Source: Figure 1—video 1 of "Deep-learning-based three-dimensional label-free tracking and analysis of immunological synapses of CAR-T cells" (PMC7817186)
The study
The authors combine optical diffraction tomography (ODT), a holographic method that maps refractive index in 3D without labels, with deep-learning segmentation to study contacts between human CD19-specific CAR-T cells (CART19) and K562 leukaemia cells expressing CD19.

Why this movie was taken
It is a test of the imaging method over a long recording of live cells. No fluorescent marker is used; the light is a 532 nm laser at an average of 11.46 mW/cm2. Single panel. Colour shows refractive index, which rises with protein density: the bar runs from 1.34 (black) through blue and cyan to 1.38 (white). The printed clock runs from 0 to 507 minutes. No scale bar is visible. The caption does not name the cells; they are probably CART19 and K562-CD19, but which is which is not labelled. It is also not stated whether each frame is a slice or a projection.

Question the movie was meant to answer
How do the image signal and the cells behave during about eight hours of repeated ODT imaging?

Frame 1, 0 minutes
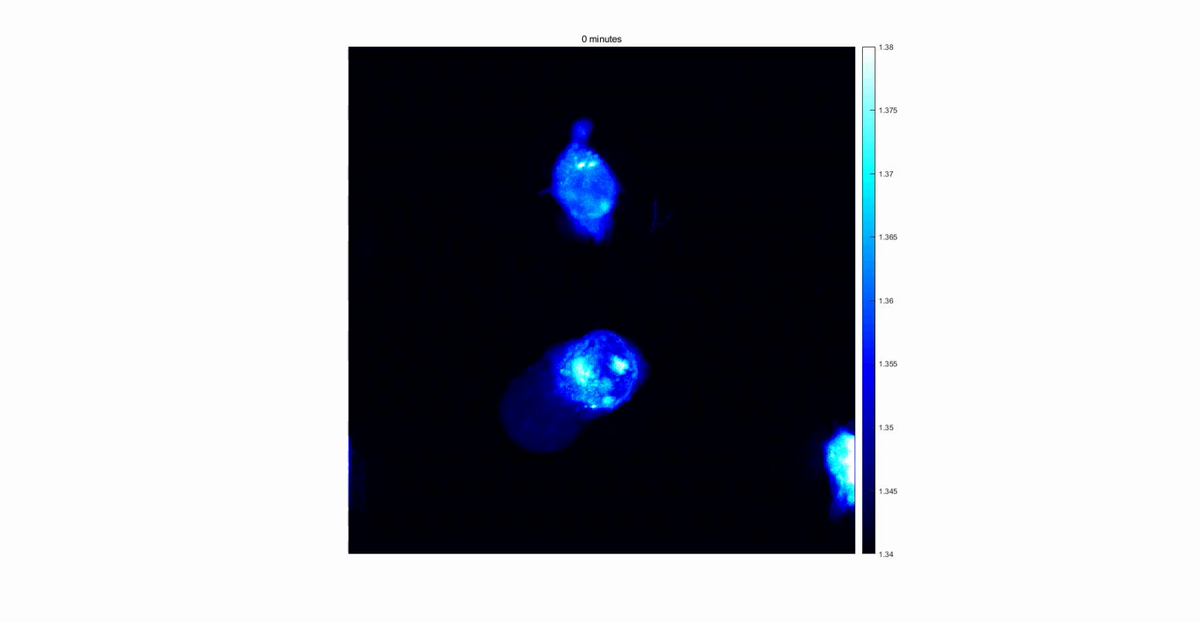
This dish should hold two kinds of human cell: CART19 T cells, whose receptor recognises CD19, and K562 leukaemia cells that display it. In other work, such T cells crawl until they meet a target, form a synapse, and release perforin and granzymes that kill it. Contrast here comes from the cells' own dry mass, mostly protein, so crowded cytoplasm, nucleoli and granules stand out from watery regions. The recording asks whether that signal stays stable, and whether cells keep behaving like living cells, through eight hours of repeated laser exposure.

At the start, the upper cell looks intact and polarised: it holds a fairly even, protein-rich body, with a knobbed projection at one end, a thinner skirt at the other and fine lateral spikes. That shape suits a crawling T cell, probably with a uropod and a leading edge. The lower cell is rounded and coarse, with dense masses inside, possibly nucleoli or condensed material, and a large, smooth, protein-poor balloon on one side. This is probably a swollen membrane bleb, suggesting injury already present before long exposure; a second, dilute cell could look similar. Its dense body covers only about 1.2 times the area of the upper cell, whereas intact K562-CD19 cells in this study cover nearly three times a T cell, so it may be a collapsed target or a damaged T cell. The two central cells do not touch, and a third is cut by the side of the field.

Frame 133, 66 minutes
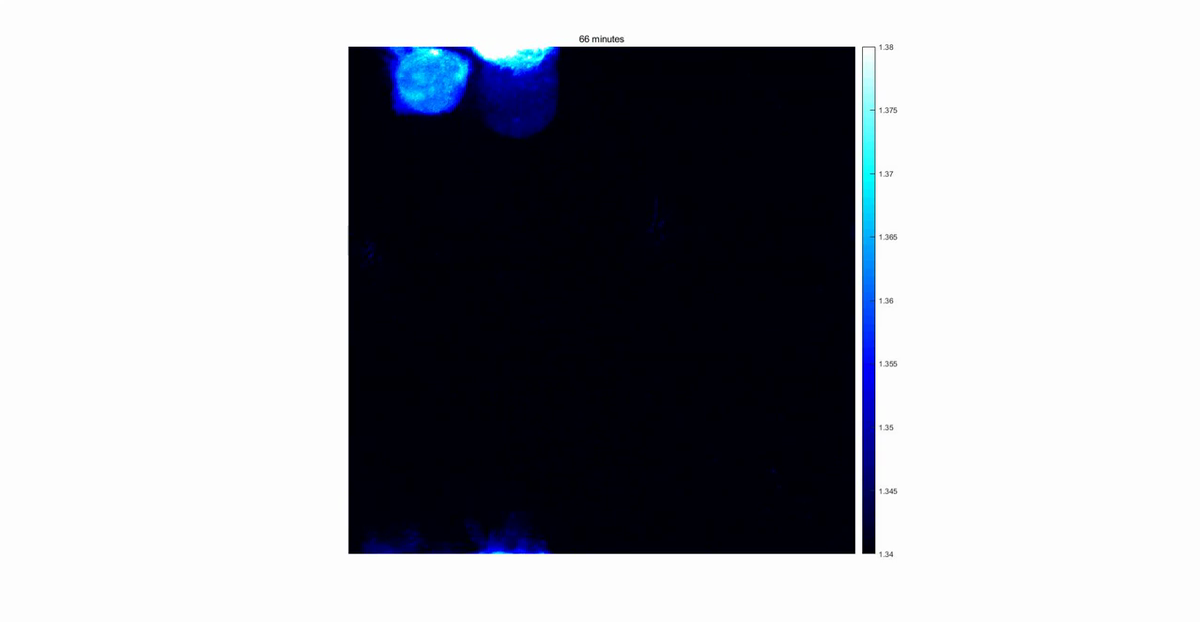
A crawling cell takes hold of the ballooned cell by its tail and hauls it off. For 48 minutes the ballooned cell, touching nothing, barely moved and its dense masses kept their pattern, while lobed, shape-changing neighbours came and went, as expected of actin-driven T cells. At 51 minutes a spread cell with a trailing knob, which had entered from the side, lay against it. At 54 that cell's front faced away while a granular knob, probably its uropod, stayed at the ballooned cell. By 57 and 60 the crawler was stretched into a taper ending at the ballooned cell, which followed it by more than one body diameter every three minutes and reached the upper edge at 63, balloon still attached.

While the ballooned cell moved between 54 and 57, a neighbour at the upper edge hardly did, so this is not the whole field shifting. Towing by a sticky uropod behind a crawling front fits best; the molecules that hold it are not shown. Such contact is too narrow to count as a killing synapse. The balloon travelling with its cell favours a bleb over a separate cell. Refractive index in edge-cut cells may be unreliable, and the faint shapes at the opposite edge mirror them, so these are probably reconstruction wrap-around rather than cells.

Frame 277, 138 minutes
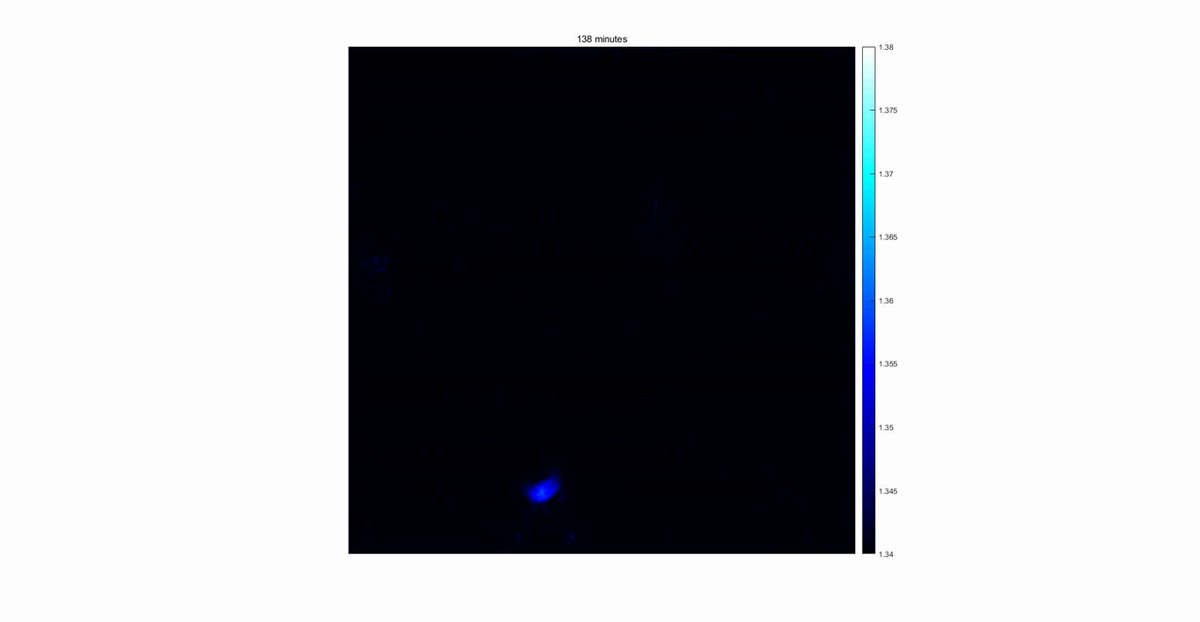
The crawling cell and the ballooned cell it was towing have left this patch of the dish, and for about an hour almost nothing living can be followed here. The ballooned cell was already cut by the upper edge at 66 minutes; only a trace remained there at 69 and nothing by 72. Since it was still being pulled that way at 63, continued hauling is the simplest explanation, with a shift of stage or focus as the alternative. The shapes at the lower edge vanished with the upper ones because they were wrap-around copies of them, so they do not show cells leaving on both sides. No cell is seen bursting, so absence does not mean death. Apart from a tiny speck at 120 to 126 minutes, the patch stayed empty.

From 135 minutes a small, moderately dense body enters from the lower edge, much smaller than the earlier cells. It may be a shed fragment or apoptotic body, or just part of a cell if this is a slice. The medium stays near 1.340 throughout, which supports a stable signal but says nothing about cell health.

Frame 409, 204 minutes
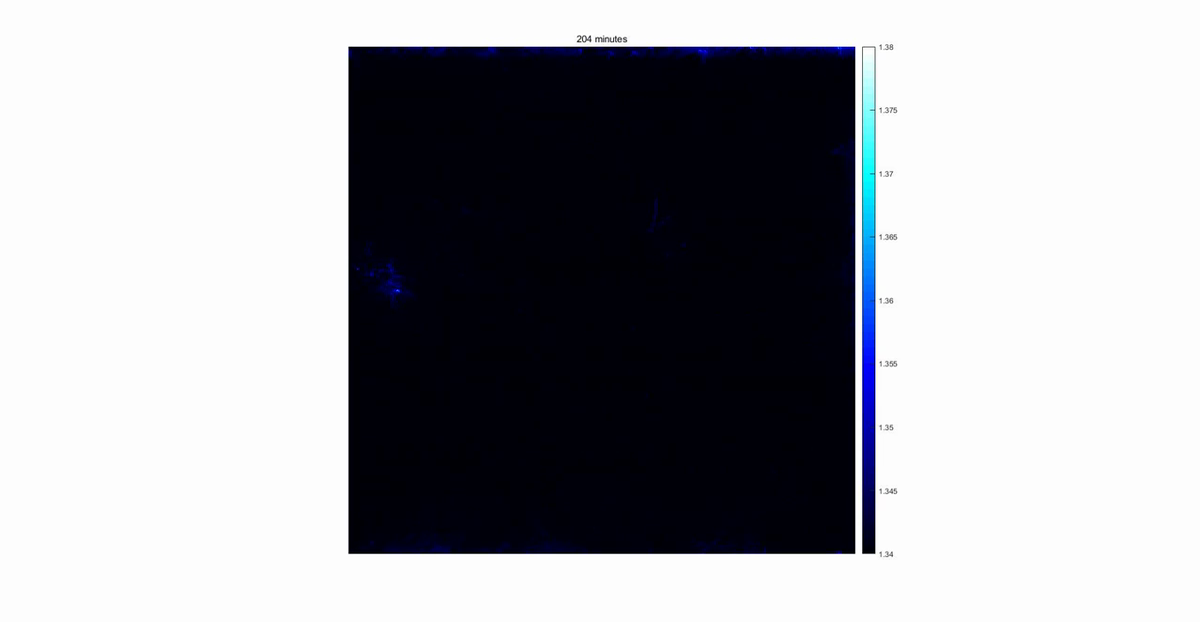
The small body that entered at 135 minutes was travelling, and it crossed the whole patch in a stop-and-go manner before leaving. It passed the middle between 150 and 153 minutes, moved fastest up to 156, paused until 159, then went on more slowly to the opposite edge by 171 and was gone by 174. Its area is less than a tenth of a motile cell's, and it kept a dense core with a thinner, changing fringe. Uneven pace and a changing outline suit actin-driven crawling, by a small cell or by a motile fragment that kept its cortex, so inert shed material looks less likely. Steady flow carrying a loose body should not pause it, and a smaller speck present at 144 to 150 does not share its path, though uneven flow or intermittent sticking remain possible.

No whole cell occupies the patch at 204 minutes, so neither contact nor killing can be judged. The granular cluster at one side stands out more now, but it has faded and returned repeatedly without moving, so focus or reconstruction may explain this better than protein accumulation.

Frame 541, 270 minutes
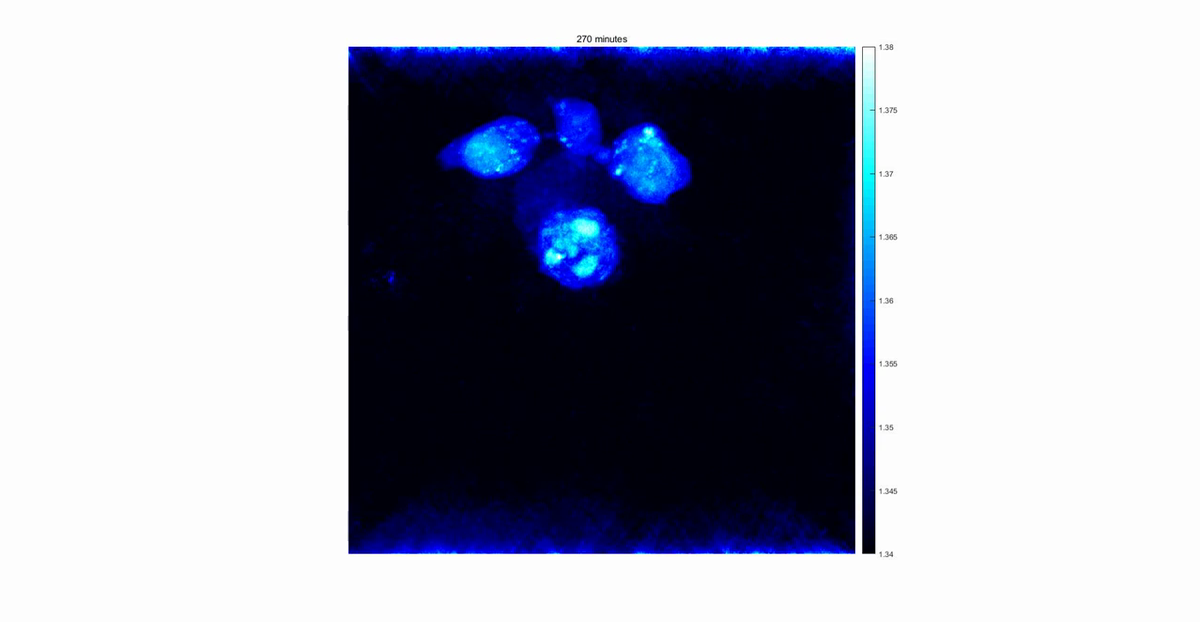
The ballooned cell, probably the one hauled away earlier, is back, and three shape-changing cells visit it twice. All four are absent at 204 minutes and well inside the field at 207, so their return is not seen crossing; a stage shift or very fast carriage would explain it. During the first visit the ballooned cell is dragged and turned: from 210 to 216 it moves over two body diameters with the group. By 219 it lies near its 213 position alone, the visitors gone. For the next 40 minutes, with nothing touching it, it hardly moves and does not turn. Cells reappear at the upper edge by 249; at 264 one presses over its dense body, which has shifted by most of a diameter, and at 270 the visitors ring the balloon, the outer two pointing narrow processes inward.

This contrast makes steady flow a poor explanation: the ballooned cell seems passive and moves when crawlers engage it. The visitors' switches between rounded, elongated and lobed forms suggest active cortical actin after more than four hours of imaging. T cells probing a target would look like this, but no stable, flattened synapse is clear. The ballooned cell keeps its dense masses and dilute bleb, so neither visit caused visible lysis; it may already be dying or dead. The balloon's present faintness also occurred at 213, so focus may explain it. The fixed faint marks did not shift when the cells reappeared, so they may be optical residue rather than landmarks.

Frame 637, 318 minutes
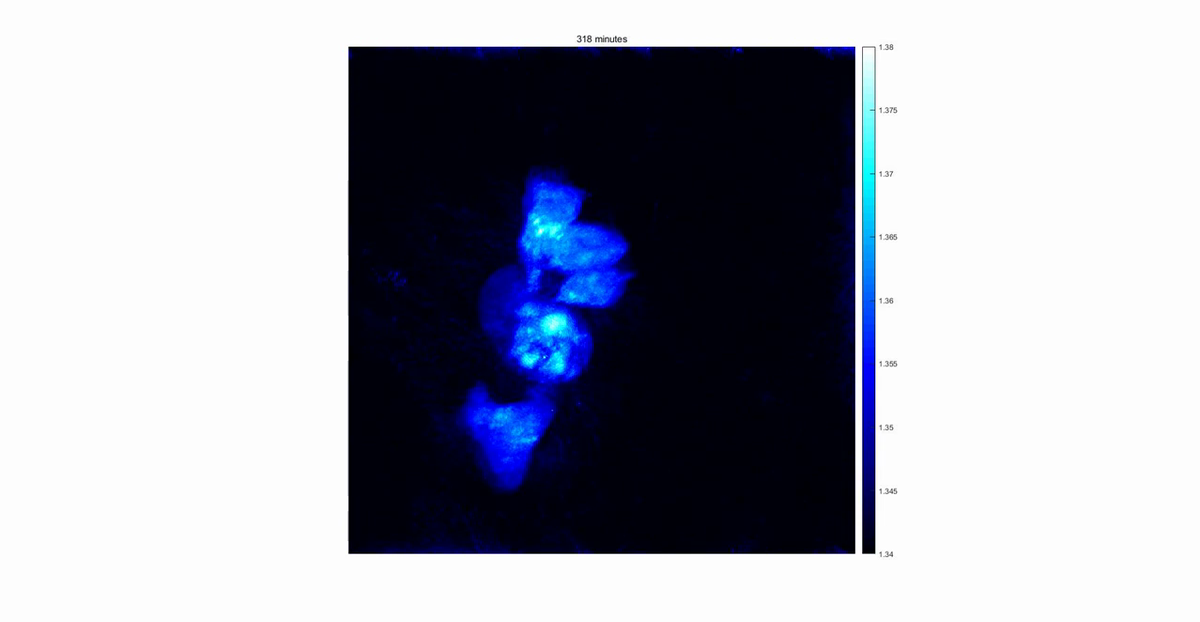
The motile cells move the ballooned cell about as they crowd it, yet nothing visibly bursts. Between 276 and 282 minutes the three visitors lead over the upper edge and the ballooned cell follows by more than its own diameter every few minutes, so the patch is empty at 285 to 294 because the group travelled out. At 297 it is back in mid-field, now with four motile cells, after a jump longer than any hauling step followed so far; a re-centred stage is likelier than carriage for the return.

From 300 to 312 the four cells surround the ballooned cell with tapering processes, one lying close against its flank at 309, and it stays almost still, as balanced pulls would keep it. By 315 one cell has moved out on the far side on a thin tail while others bunch together; the ballooned cell then moves nearly two diameters by 318, when three cells sit on the balloon's side and the fourth opposite. Such rearrangement suggests actin-driven motility that survives five hours of imaging. Overlap in a slice or projection cannot prove a synapse, and a stage shift could add to the last jump.

The ballooned cell keeps its dense masses and faint bleb, so it has probably been injured for hours rather than freshly lysed.

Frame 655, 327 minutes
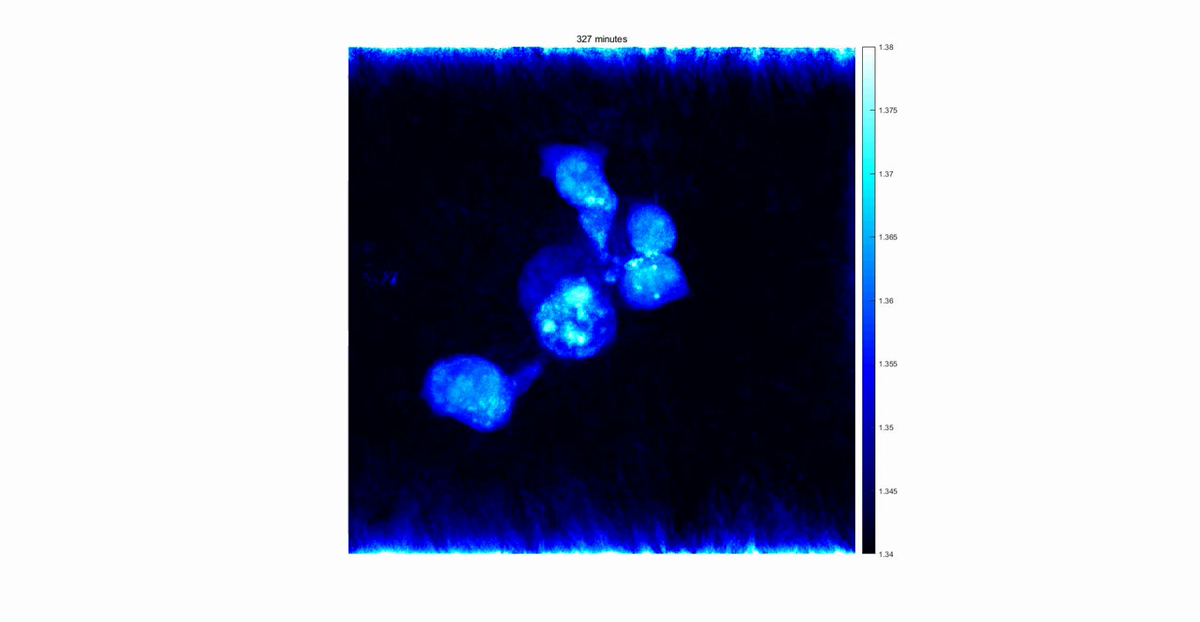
The motile cells are backing off the ballooned cell while staying anchored to it, probably by their tails. The cell opposite the balloon drew its blunt far end in, lengthened, then rounded up farther out, leaving a narrow process toward the ballooned cell. The outermost cell on the balloon's side likewise became a teardrop tapering inward, and another was briefly held by a thin stalk. In other work, T cells can stay attached by a sticky uropod while the front crawls away, so the inward processes I read as probing may partly be trailing tails. Narrow contacts like these do not look like broad, flattened synapses.

The two remaining cells now press together; both were present earlier, so this is not division. The ballooned cell shifted slightly toward this side relative to stationary debris, perhaps tugged, but kept its bleb and dense masses, with no visible lysis. Its denser look now is unreliable, because an edge artefact appears in the same frame.

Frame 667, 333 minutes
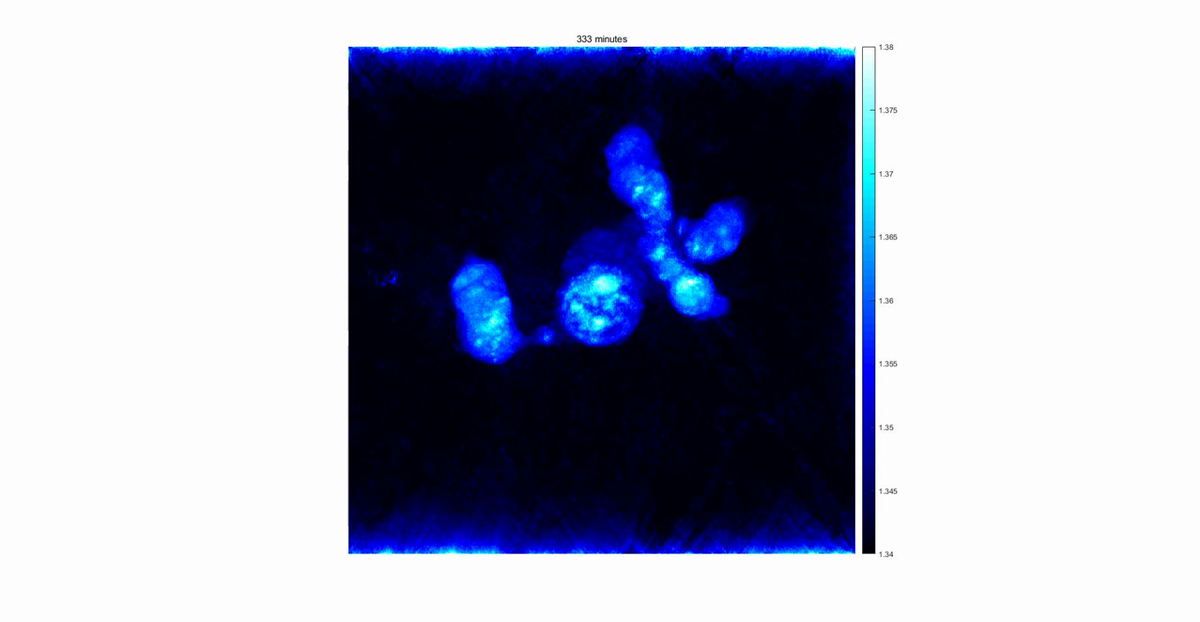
The motile cells keep pulling outward while their tails stay tethered around the ballooned cell. The cell opposite the balloon shows this best: its process still reached the ballooned cell at 330 minutes, then within three minutes the cell swung about one cell length along that side and elongated, leaving a thin, beaded thread behind. A front crawling off while a uropod sticks would do this, supporting the trailing-tail reading. In other work, T cells whose contractile ROCK signalling was inhibited also moved forward while a long tail stayed stuck behind (PMC2808253).

The two pressed cells had separated by 330, so that contact was brief. By 333 one of them probably stretched inward to meet the teardrop cell's tail, forming a continuous strand, but membranes are not resolved, so touching and overlap look alike.

The ballooned cell has shifted further toward this group, by nearly half its diameter, and its balloon has swung round toward the same side while the dense masses kept their arrangement and hardly turned. A pliable bleb being tugged fits this better than the whole cell rolling. No lysis is visible, and the motile cells remain vigorous after five and a half hours.

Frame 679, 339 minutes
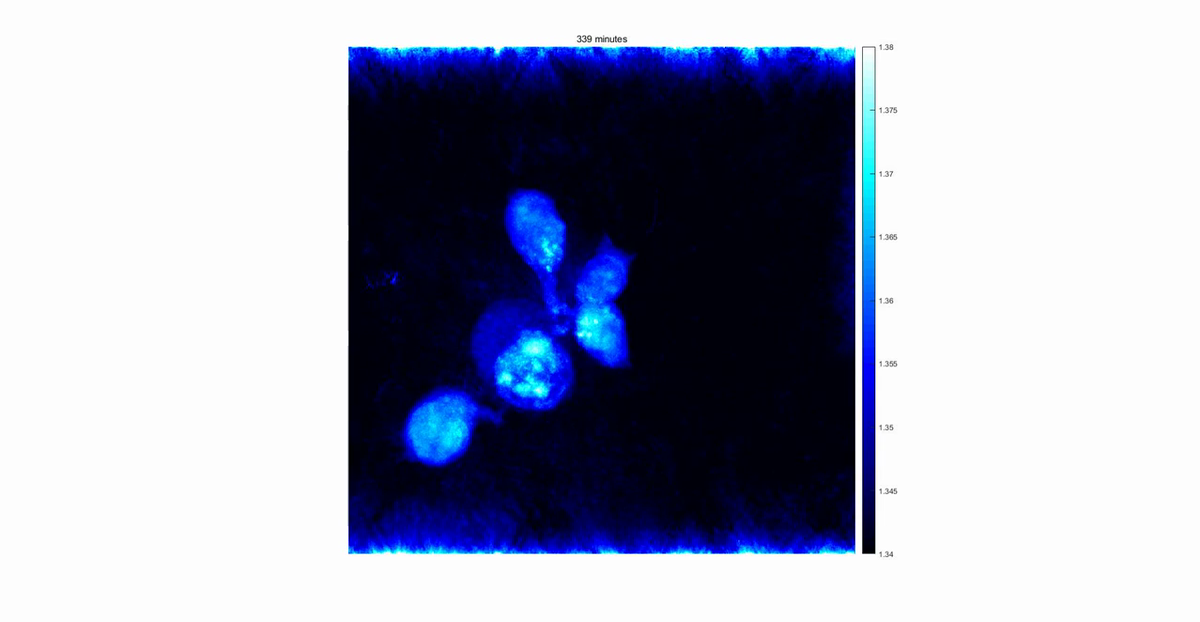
The motile cells are letting go of some contacts while pulling in their tails. By 336 minutes the strand between the teardrop cell and its neighbour had broken up: the neighbour drew into a compact body, leaving the teardrop on a thin, beaded neck that still ends beside the balloon. The cell opposite became a teardrop too, then rounded by 339, its tail bent and reaching only near the ballooned cell. Actomyosin contraction of sticky tails would do this. Two cells beside the balloon now press together again.

Between 336 and 339 the whole group shifted toward the side of the opposite cell, the ballooned cell by more than its own diameter and the three clustered cells most, so it also tightened. Towing by the opposite cell fits the direction, with contraction of the cluster's tails adding to it, but its tail no longer clearly reaches the ballooned cell and a stage shift cannot be excluded. Steady drift fits poorly, since the ballooned cell hardly moved when it was alone.

The balloon swung back across the dense body while the masses kept their orientation, again favouring a pliable bleb being tugged, or a separate dilute cell. Still no lysis is visible.

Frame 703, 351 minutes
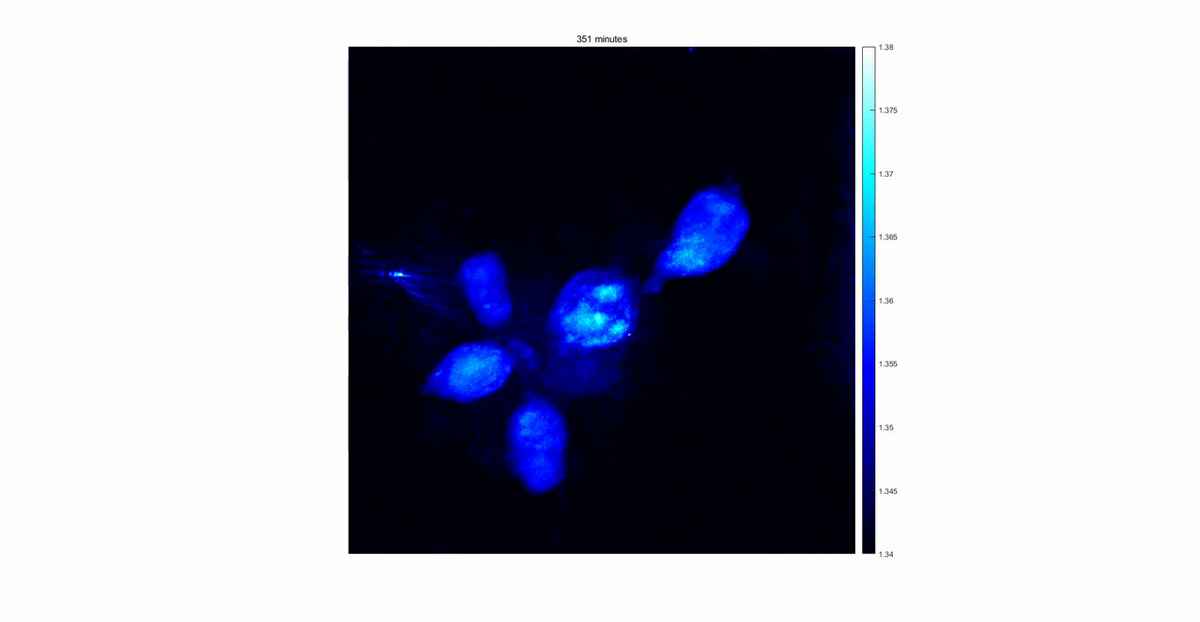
The cells turn about half a circle as one group between 345 and 348 minutes, so they are probably tied together more firmly than they are to the glass. The three-cell cluster, the ballooned cell, the balloon, the dense masses and the fourth cell all turn by about 170 degrees and keep their relative places. Independent crawling would hardly reproduce that arrangement. Uneven pulling by cells linked through their tails could spin the rosette, since the ballooned cell neither moved nor turned for 40 minutes while nothing touched it; a brief disturbance of the fluid or a turned dish would look the same, because the fixed marks may be optical residue. The balloon turning with its cell favours attachment.

Individual cells still change shape around this turn. The fourth cell had moved partly out of the field at 342, and the pressed pair had parted by 345. By 351 the three clustered cells have splayed apart, their tails thinner or no longer traceable to a faint hub, consistent with retraction, while the fourth has lengthened with its tail toward the ballooned cell. The cells read slightly lower at 351, just after a scan with bright edge bands, so this is not evidence of protein loss; no lysis is visible.

